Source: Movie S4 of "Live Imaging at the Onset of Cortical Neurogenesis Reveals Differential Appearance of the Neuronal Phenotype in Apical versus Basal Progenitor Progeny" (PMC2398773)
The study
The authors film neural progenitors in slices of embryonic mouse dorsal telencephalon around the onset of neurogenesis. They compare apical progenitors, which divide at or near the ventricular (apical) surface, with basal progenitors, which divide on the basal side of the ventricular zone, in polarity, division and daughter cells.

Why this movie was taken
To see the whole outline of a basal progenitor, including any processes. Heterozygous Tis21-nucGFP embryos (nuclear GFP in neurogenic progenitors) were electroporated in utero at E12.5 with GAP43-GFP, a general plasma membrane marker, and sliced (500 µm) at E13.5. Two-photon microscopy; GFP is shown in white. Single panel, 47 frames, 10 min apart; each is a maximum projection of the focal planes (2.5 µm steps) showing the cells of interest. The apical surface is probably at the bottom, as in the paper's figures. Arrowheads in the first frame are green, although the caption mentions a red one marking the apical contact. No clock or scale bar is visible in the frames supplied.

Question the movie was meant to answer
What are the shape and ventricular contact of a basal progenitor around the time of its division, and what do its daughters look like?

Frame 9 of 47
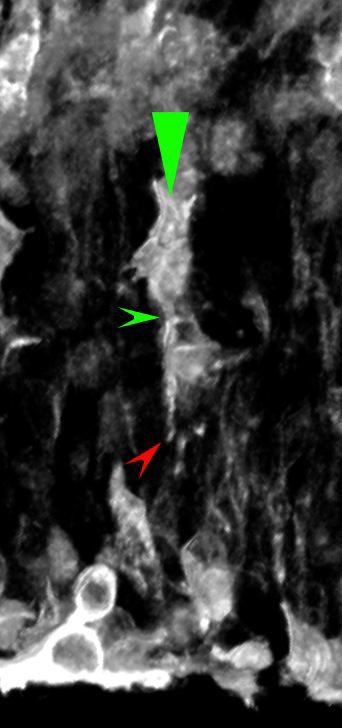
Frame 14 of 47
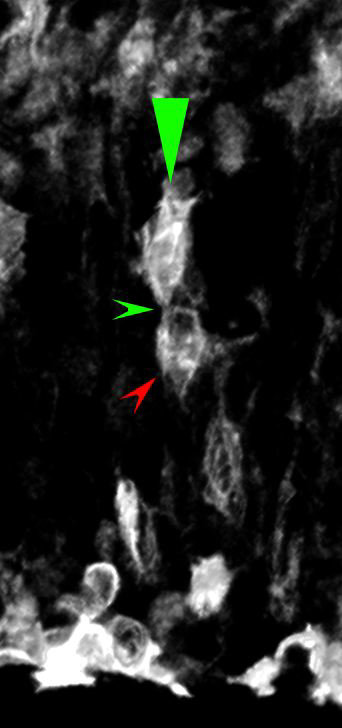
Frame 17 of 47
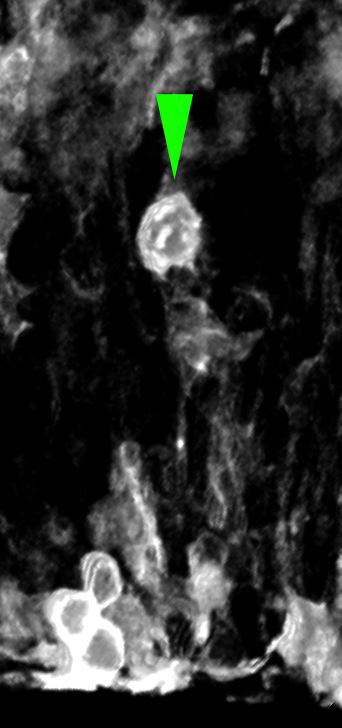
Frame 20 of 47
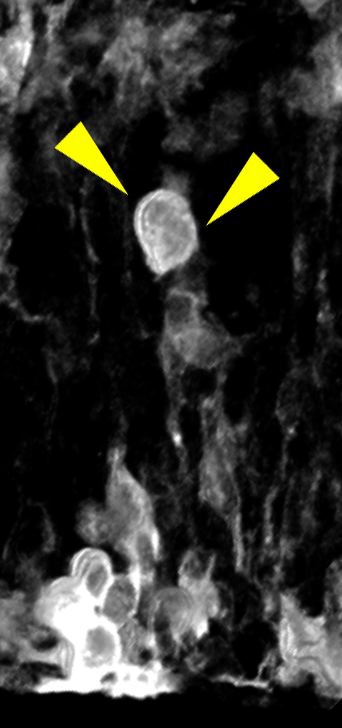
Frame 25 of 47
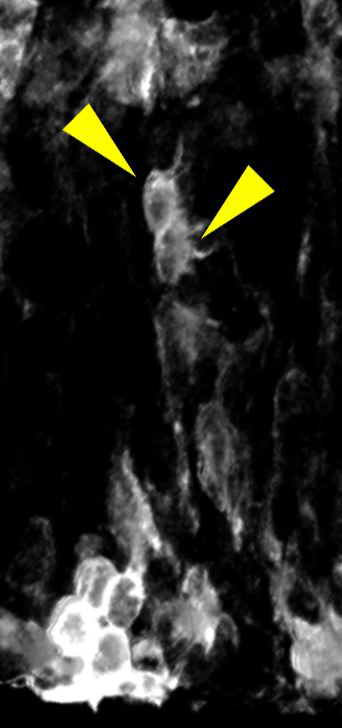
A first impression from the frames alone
A short strand stays in the mother's old path after her process withdraws, and later looks like the neighbour's apical process. Seen: in frames 9-12 a separate short strand lies slightly beside and apical to the marked process tip, and it stays at about the same height while the tip withdraws basally. From frame 17, once the mother is round, a beaded thread occupies nearly the same place and seems to join the apical side of the neighbour. Inference, three readings: (a) the mother shed part of her distal process, so loss combined retraction with pinching off; (b) the neighbour already had a process bundled with the mother's, so part of the early 'mother's process' may be the neighbour's; (c) the neighbour grew one into the vacated path. Established: differentiating cells in other neuroepithelia can shed their apical tip, so (a) is possible. Reading (b) would change how far the mother's own process reached in frame 1. Plane changes and a missing frame 13 leave continuity of the strand unproved.

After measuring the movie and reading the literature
Strand left in retracting progenitor's path, owner unknown
In one filmed cell, a short bright strand stays where a dividing brain progenitor's foot used to be after the foot is pulled in, but a flattened single-colour movie cannot tell whether the cell shed it or whether it belongs to a cell next door.

Before dividing, the marked basal progenitor draws in its apical process. The first reader saw a short strand left in its path and asked whether the mother shed it, the neighbour owned it, or the neighbour grew it. The strand is real; its owner cannot be settled from this movie.

What is seen, in 1 cell of 1 movie: in frames 10-13 a thin line of contrast 76-149 holds its top between y 428 and 436 while the mother's tip recedes from y 426 to about 410. In 5 of 5 frames (9-13) the brightest route to the mother is 9-32, against 102-121 when the process was unbroken in frames 6-8. The route to the neighbour is equally dark. The strand is thus isolated from both in projection.

It predates the gap. A similar two-bead pattern lies inside the marked process in frame 8, and a dim piece lies beyond the marked tip in frame 7. The marked tip moves back apically by 16 px in frame 8, then leaves the strand in frame 9. Either two overlapping structures were marked as one, or one process broke.

The test that I could run went against my first reading. Side-by-side processes should give two ridges before retraction, but frames 1-6 show one process ridge at these heights, and the strand later lies on that same line. The 8-16 px offset arises because the mother's stub shifts. Only closely overlapping processes remain possible. This raises shedding to about 35%.

I still put another cell's process slightly ahead (about 50%). Isolated strands of this shape are found in most frames. A thread at the same height brightens along its length in frames 15-17 and points to the neighbour, and a partial thread descends from the neighbour in frame 13. But the strand cannot be followed through frames 14-16, the later link is weak, and the neighbour ends in a taper in frame 14. New growth by the neighbour gets about 12%.

The source passages describe retraction only. Table 1 scores 9 membrane-GFP cells, none with ventricular contact, and does not score fragments. The other movies opened carry a neuronal label and cannot test this. The nearest opened paper describes apical abscission in chick; a review says the cilium-leaving form was unreported in mouse brain, while using 'shed' for some intermediate progenitors.

What would decide it is the original z-stack for frames 6-17, or two-colour labelling. Withdrawal before mitosis, the paper's point, is untouched.

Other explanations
(a) The mother sheds a distal piece. About 35%, raised after a check. For: the strand lies on the line of the single process seen in frames 1-6; it was continuous with it in projection (102-121, frames 6-8); it separates in one 10-min step and dims after frame 12. Against: no constriction seen; a bright thread reappears at the same height from frame 17; other isolated strands are common; 1 cell only.
(c) The neighbour grows a process into the vacated path (strand in frames 9-13 unrelated or shed). About 12%. For: taper ending near y 405 in frame 14, thread to about 460 by frame 17. Against: brightens along its length with no visible advancing tip; frames 14-15 are dim.
(d) Noise, compression or arrow overlay. Under 3%: contrast 76-149 in 4 of 4 frames, away from coloured pixels.

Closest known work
PMC5653239 (opened by passages), nearest: chick neural tube neurons detach by apical abscission, leaving an abscised particle while the process withdraws. Same: a membrane piece separates from a withdrawing process. Different: a small tip at the ventricle, in chick neurons; here a strand of about 45-55 px midway up the ventricular zone.
PMC7892903 (opened by passages): review saying that abscission leaving the cilium behind had not been reported in developing mouse brain, and that some intermediate progenitors 'shed their apical processes during G2'. No left-behind strand in the passages read.
PMC6592889 (opened by passages): Lzts1-overexpressing mouse radial glia retract the process before mitosis; no fragment in the passages read.
PMC2398773 (source, opened): retraction only.
PMC7252506 (abstract only). PMC4066580 (not in the open collection).
Left as new: only an unassigned strand in 1 cell.

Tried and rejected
My first reading used lateral offset as evidence for a second cell; a check shows that the mother's stub moved, not the strand, so it is withdrawn. The call it an artefact is also withdrawn. Brightest-path linkage could not assign the strand: mother and neighbour seeds merge basally, so equal values show isolation only, and the mother seed fails after about frame 14; its decoy seeds often hit another cell. First run crashed. Kymograph too crowded for tip speeds. Whole-image registration unreliable. Tubb3-mGFP movies rejected as controls. No scale bar, so pixels only.

